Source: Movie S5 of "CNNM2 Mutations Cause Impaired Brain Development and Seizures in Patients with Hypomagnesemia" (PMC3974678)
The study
The authors look for CNNM2 mutations in patients with low serum magnesium, seizures and intellectual disability. They test CNNM2 function in magnesium uptake by cultured cells and by knocking down its two zebrafish counterparts, cnnm2a and cnnm2b.

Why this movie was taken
It is a representative recording from the spontaneous contraction assay, in which complete body contractions per embryo are counted over 30 s as an indicator of motor neuron activity. Live zebrafish embryos (wild-type Tupfel long-fin strain), 25 hours after fertilization, had been injected at the one- to two-cell stage with 8 ng of a morpholino that blocks cnnm2b translation. Companion movies show embryos given control morpholino (S4) or cnnm2b morpholino plus mutant (p.Glu357Lys) mouse CNNM2 cRNA (S6). Single view through a stereomicroscope, about twelve embryos in the field; no fluorescent marker, and colours carry no label. No clock or scale bar is printed; frame interval and movie duration are not stated.

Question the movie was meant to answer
Do embryos injected with cnnm2b morpholino make spontaneous body contractions, and how often?

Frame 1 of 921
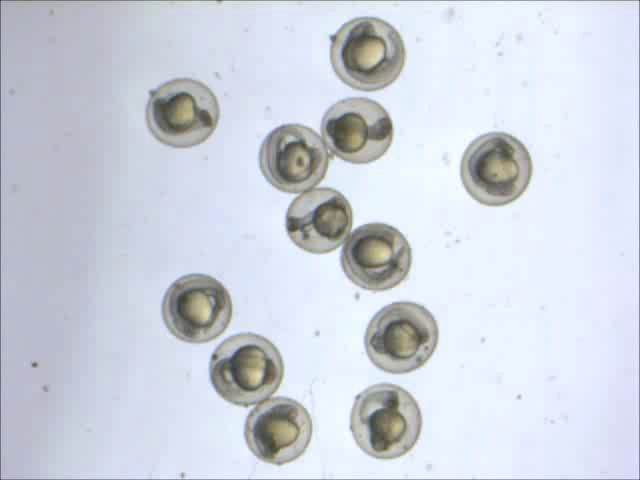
Each of these twelve zebrafish embryos, about a day old, carries a newly working motor circuit inside its chorion. From other work on zebrafish, pacemaker-like spinal interneurons and primary motor neurons, electrically coupled through gap junctions, fire periodic bursts at this age. Motor neurons release acetylcholine onto the trunk muscle, and one side shortens, coiling the tail. The rhythm arises in the spinal cord and needs no brain input. It normally peaks at around 19 hours and is already declining by 25, so even healthy embryos should coil only intermittently, and small differences in stage matter.

The cnnm2b morpholino should reduce translation of one of two CNNM2 counterparts, proteins linked to magnesium handling. The assay asks whether that loss alters motor output. Disturbed magnesium could plausibly change neuronal excitability, but altered circuit development or a developmental delay could also change the count.

At this moment the embryos look intact: each has a rounded yolk with denser head and trunk tissue wrapped around it, none is uniformly opaque as a dead embryo would be, and fluid-filled space leaves room to move. They lie in different orientations, so a bent trunk here may be resting posture; a single frame cannot show contraction.

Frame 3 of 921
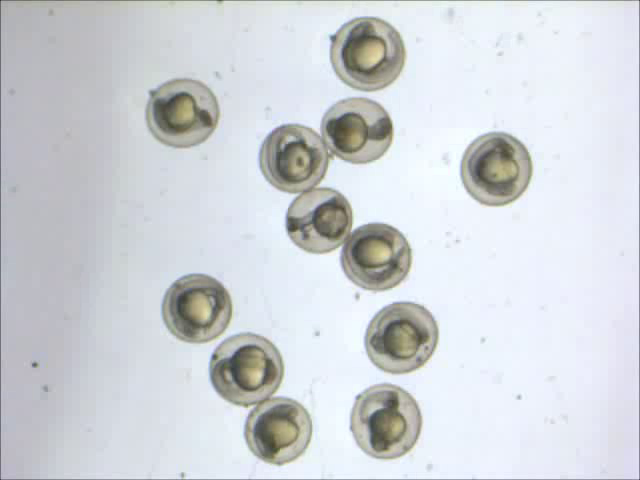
None of the twelve embryos contracts over this interval: every trunk and tail keeps its position against its own yolk, including the tail lying beside the yolk of the embryo near the centre of the group. The overall brightening is a change in illumination or camera exposure, not in the tissue.

The spinal circuits are probably between bursts, with too little motor neuron drive to shorten one side of the trunk. This stillness says nothing yet about the cnnm2b knockdown. In other work, a coil at this age takes around a second or less and is followed by a rest of many seconds, so two frames so close together would usually catch healthy embryos at rest too. It does suggest that the bent postures seen here are mostly how the embryos lie folded inside the chorion, though a very slow or held contraction cannot be excluded.

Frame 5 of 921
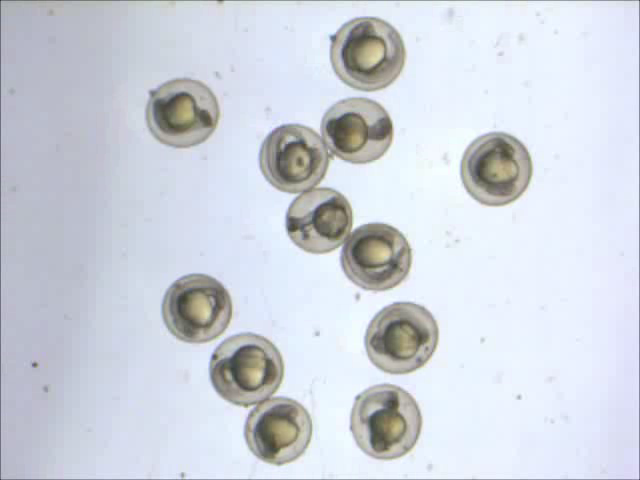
All twelve embryos remain at rest. Each trunk and tail holds its place against the yolk, including in the embryos near the centre of the group, where the tail's outline is easiest to follow, so no motor burst strong enough to bend the body is visible here.

The interval is probably very short. If the 921 frames span roughly the 30 s counting period, which is not stated, two frames cover less than a tenth of a second, only a fraction of a single coil. This therefore mainly suggests that no embryo was in the fast phase of a coil, when the tail should shift noticeably even between close frames. Quiet spinal circuits between bursts and circuits weakened by the cnnm2b knockdown would look the same over so short a time, so the contraction rate remains open.

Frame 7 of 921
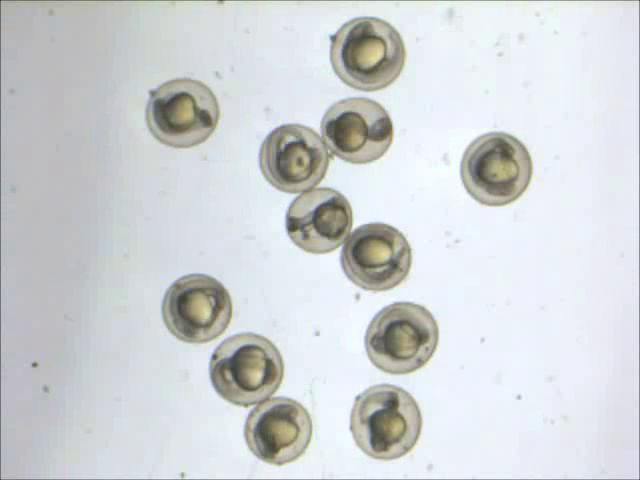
The spinal circuit of one embryo, second from the top of the central cluster, may be starting to drive a coil. Its folded tail begins to curl more tightly beside the yolk, and the yolk is nudged within the chorion. The change is small, but it is confined to this embryo, so it is probably the first shortening of trunk muscle and not the slight shift in lamp or camera tint that affects the whole field.

The other embryos hold their trunks and tails against their yolks. Their motor neurons are probably below the drive needed to bend the body, although subthreshold activity would not show here. Because these frames are under 1% of the recording, stillness in the others fits an ordinary pause between bursts as well as it fits reduced output after cnnm2b knockdown. Only a count over the full recording, set against the control-morpholino embryos, can separate the two.

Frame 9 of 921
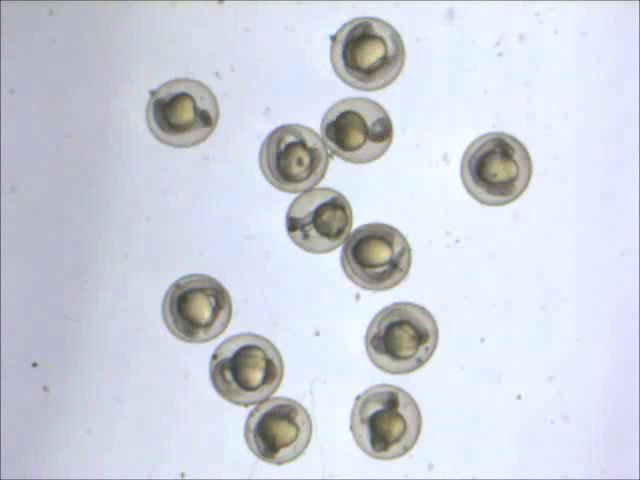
Motor neurons in two neighbouring embryos are very probably starting to drive coils. In the embryo second from the top of the central cluster, the tail that lay folded beside the yolk curls further into a hook with a clear gap opening inside it, and the yolk shifts slightly. This continues the small change seen at the last note. In the topmost embryo, the body beside the lower edge of the yolk begins to press across it. Both changes are local, so they are bending bodies and not the exposure flicker that touches the whole field.

Trunk muscle shortening on one side would pull the tail in this way. The two onsets fall close together, but two events cannot show whether that is more than chance.

The other embryos keep their positions, so their circuits are probably in the quiet phase. At least two embryos can therefore generate motor output despite the cnnm2b morpholino; how often they do so is still open.

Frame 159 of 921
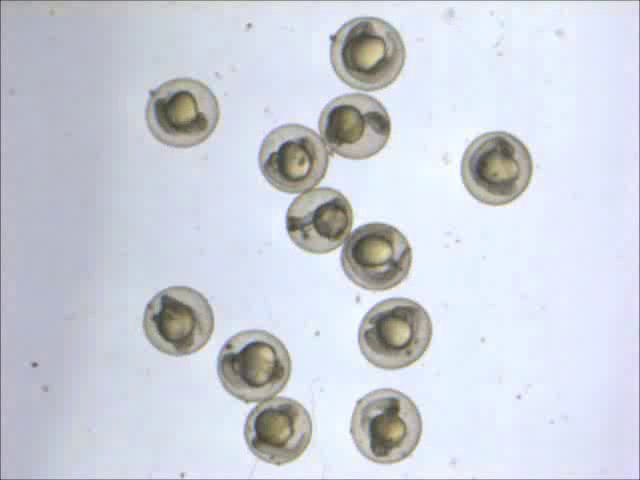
Spinal motor circuits have driven body contractions in seven of the twelve embryos since the last note, so the cnnm2b morpholino has not silenced motor output. The two coils that had just begun ran to completion: the topmost embryo's tail swept across its yolk and returned, and its neighbour's tail swung round into a new curve. The embryo below the lower end of the cluster, the isolated lower-left one, the lower-middle one, the leftmost of the cluster and the upper-left one then each contracted in turn. Each burst lasted roughly 6 to 25 frames.

The lower-left embryo turned over quickly; its chorion then glided on by about a third of its width while nearby debris stayed put. The coil probably shifts the heavy yolk and the egg rolls passively afterwards, so posture and chorion position outlast muscle activity.

The upper-left embryo has only just contracted and still holds its tail refolded. The other five, including the one at the centre of the cluster, made no detectable contraction; for them this looks like true rest. Whether the rate is altered needs the control embryos.

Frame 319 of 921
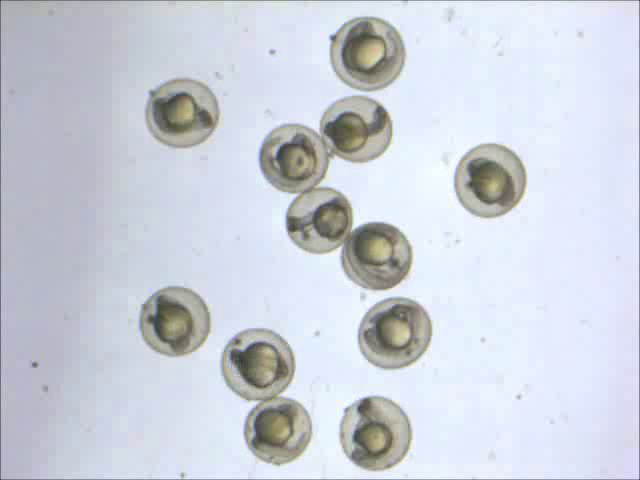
The embryo left of the lower middle is contracting now: within a few frames its yolk starts to roll and its trunk changes angle inside the chorion, as expected when motor neurons make trunk muscle shorten on one side.

Five other embryos have contracted once each since the last note. The leftmost embryo of the cluster and the lowermost embryo moved first. The tail of the embryo second from the top of the cluster then went from a compact fold to a longer curve, and the lowest of the cluster and the far-right embryo followed. The far-right and lowermost embryos turned and their chorions were displaced in different directions while fixed debris stayed put, which points to each embryo's own trunk muscle and not stage drift.

The remaining six, including the central embryo for a second time, show no contraction at all, so their circuits have paused for the whole interval. Brief bursts separated by much longer rests fit spontaneous coiling at this age. Activity persists despite the cnnm2b morpholino, though residual protein or cnnm2a could contribute.

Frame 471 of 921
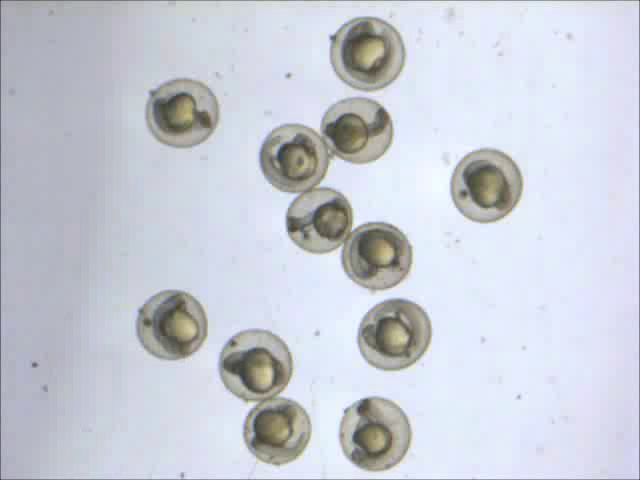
The spinal motor circuit of the isolated embryo to the lower left is very probably ending a strong burst. Its yolk rolls and its dark trunk swings to a new side within about eight frames, then slows over the last few. It fits trunk muscle shortening on one side and levering the body around inside the chorion, though passive rolling after a coil may account for part of the turn.

Five others have contracted since the last note. The embryo left of the lower middle finished the coil it was in; the lowest of the cluster and its neighbour below refolded their tails. The topmost embryo swept its tail across its yolk and back, and the upper-left embryo tucked its tail and let it out again, so both ended close to their earlier poses. Relaxed trunks can thus return to the same resting position after a full burst.

The far-right embryo only drifted slowly, probably passive rolling after its earlier coil. It and five others, including the central embryo for a third time, made no contraction. Activity is uneven and intermittent after cnnm2b knockdown.

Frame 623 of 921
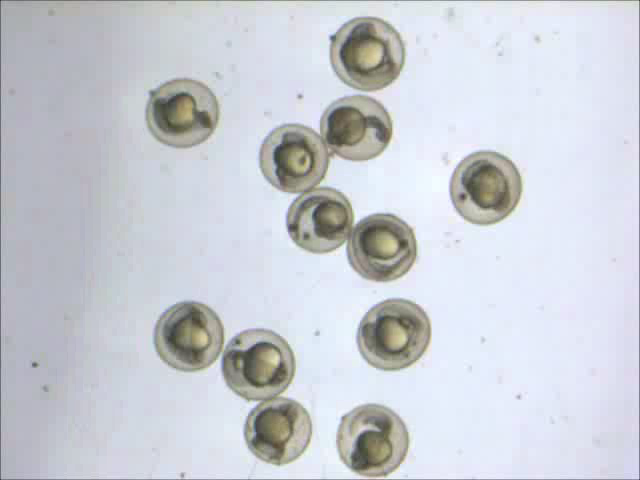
Spinal motor circuits are still driving strong contractions, now including the central embryo of the cluster. After no contraction in the first half of the recording, its tail swings from pointing straight away from the yolk into a long curve, so its motor pathway works despite the cnnm2b morpholino.

Seven others have contracted since the last note: the lower-middle embryo twice, and once each the lowermost embryo, the leftmost and second from the top of the cluster, the one below the cluster's lower end, the one left of the lower middle and the topmost. The far-right embryo is just starting a coil: its yolk and trunk begin to turn in the last frames.

The isolated embryo to the lower left was displaced by about a third of its chorion's width, but it only glided slowly after the turn seen at the last note, with no new burst. The lowest of the cluster also drifted and settled without a fast movement. These two are probably passive rolling, not muscle activity; with the upper-left embryo they are the only three with no contraction. Activity is widespread but brief in each embryo.

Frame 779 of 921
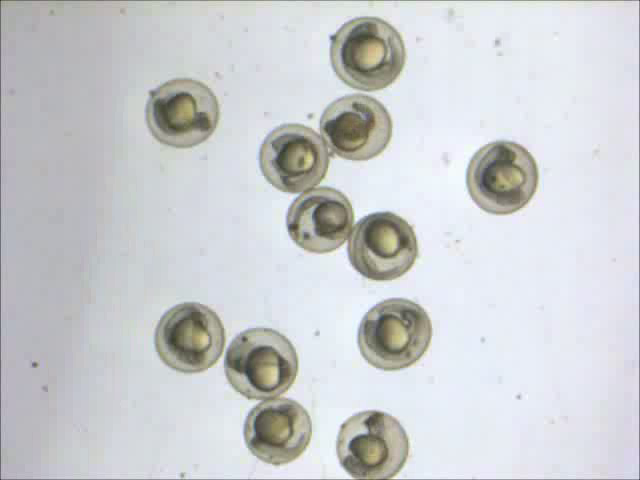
The spinal circuit of the embryo second from the top of the central cluster is very probably driving a coil now, the clearest active bend so far. Its tail sweeps up from its base beside the yolk, then its tip hooks back toward the head within about eight frames, as expected when motor neurons make trunk muscle shorten on one side. The tail curved the opposite way at the last note, which could reflect activity on alternating sides, although a body roll could also reverse the apparent bend.

The far-right embryo has turned and its chorion has moved by about a quarter of its width, supporting the coil suspected earlier. The lowermost embryo and the lowest of the cluster have refolded their tails, so they have probably coiled again too. About five embryos, including the central one, look nearly unchanged.

Full-body activity therefore persists late in the recording despite the cnnm2b morpholino, with no sign of complete fatigue or paralysis. The rate, and any deficit, still needs counts against controls.

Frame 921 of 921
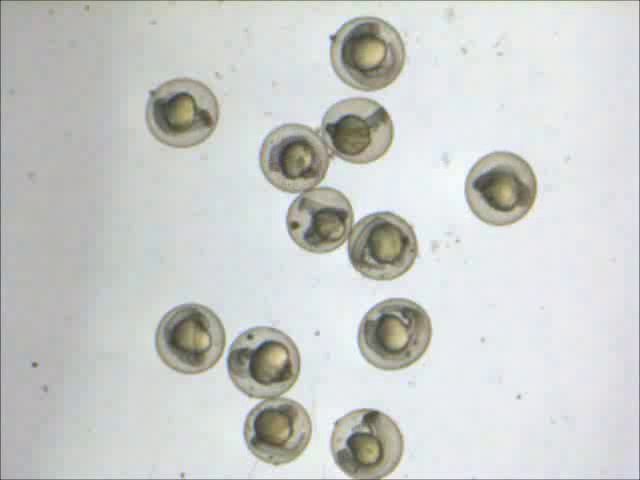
The leftmost embryo of the cluster is contracting as the recording ends: its body has been swinging around the yolk for about the last dozen frames, so its motor circuit is still bursting.

The embryo second from the top of the cluster relaxed from its hook, then coiled a second time within about 40 frames, bending its tail over the yolk again before settling with the tail straight out. Such a short gap shows that one circuit can fire again quickly, although most rests here are far longer. The embryo left of the lower middle, the far-right, the topmost, the central, the lowermost and the lowest of the cluster have each contracted once more, several close together near the end. The leftmost embryo also made an earlier coil in this interval.

Four embryos made no clear contraction. To the movie's question, every embryo given cnnm2b morpholino contracts repeatedly, between two and seven times in the recording. The pathway from spinal cord to muscle therefore works; whether its rate is altered depends on the comparison with control-morpholino embryos.

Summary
At about a day old, the zebrafish spinal cord drives trunk muscle before swimming begins. From other work, electrically coupled interneurons and motor neurons fire periodic bursts, and events become rare (below 0.1 Hz) by 26–29 hours [PMC3525839]. This movie shows the muscle's output, not the firing.

All twelve embryos, given cnnm2b morpholino, contracted in brief bursts of roughly 6–25 frames separated by long rests. Two were already starting to coil by frames 7–9, in the topmost embryo and its neighbour. Seven embryos had contracted by frame 159. Bursts then continued throughout: one was in progress at frame 319, the lower-left embryo turned abruptly at about frames 461–471, the central embryo first moved near frame 480, and the second-from-top embryo hooked its tail at about frames 767–779 and coiled again near frame 815. The leftmost embryo of the cluster was contracting at the last frame. Fast turns were followed by slow gliding of the chorion, which is not new muscle activity.

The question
Yes, they contract. I count 44 contraction episodes in twelve embryos, a mean of 3.7 each, ranging from two (the central and lower-left embryos) to seven (the leftmost of the cluster). If the 921 frames are about 30 s, which is not stated, this is about 0.12 per second per embryo. Very weak movements may be missed, and two bends in quick succession count as one.

The same measure on the control-morpholino movie (S4) finds roughly 14 episodes in twelve embryos, about one each, some of them near-threshold or passive drift, and about half of those embryos show none. In this pair of recordings the knockdown embryos are therefore more active, not less. In S6 (morpholino plus mutant CNNM2 RNA) most embryos move more often still, but many barely pause and the embryos appear larger, so I do not give a count. One dish per condition cannot establish an effect: stage, temperature, handling and morpholino toxicity could all differ.

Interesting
First, more frequent coiling would fit a circuit that is more excitable when magnesium handling is disturbed, but this movie reports neither magnesium nor neuronal firing. A delay in development would also raise the count, because coiling normally declines at this age. Confidence in the higher count is good for these two movies, low for the cause. Blinded counts across clutches with careful staging, and magnesium supplementation, would test it.

Second, embryos can return to an earlier pose. The topmost embryo coils four times and the upper-left one three times, yet both mostly settle back near the pose they left, so comparing resting postures misses contractions. Conversely, chorions glide for up to about 100 frames after a fast turn, so displacement alone overcounts them. Confidence is high for the timing, moderate for passive rolling as the cause; dechorionating would test it.

Third, siblings differ more than threefold in episode number, and bursts in different embryos are not clustered in time beyond chance, which suggests each circuit keeps its own rhythm and is not responding to a shared disturbance. The spread could reflect morpholino dose, stage or chance. Confidence is low; longer recordings with a co-injected dose tracer could separate these.

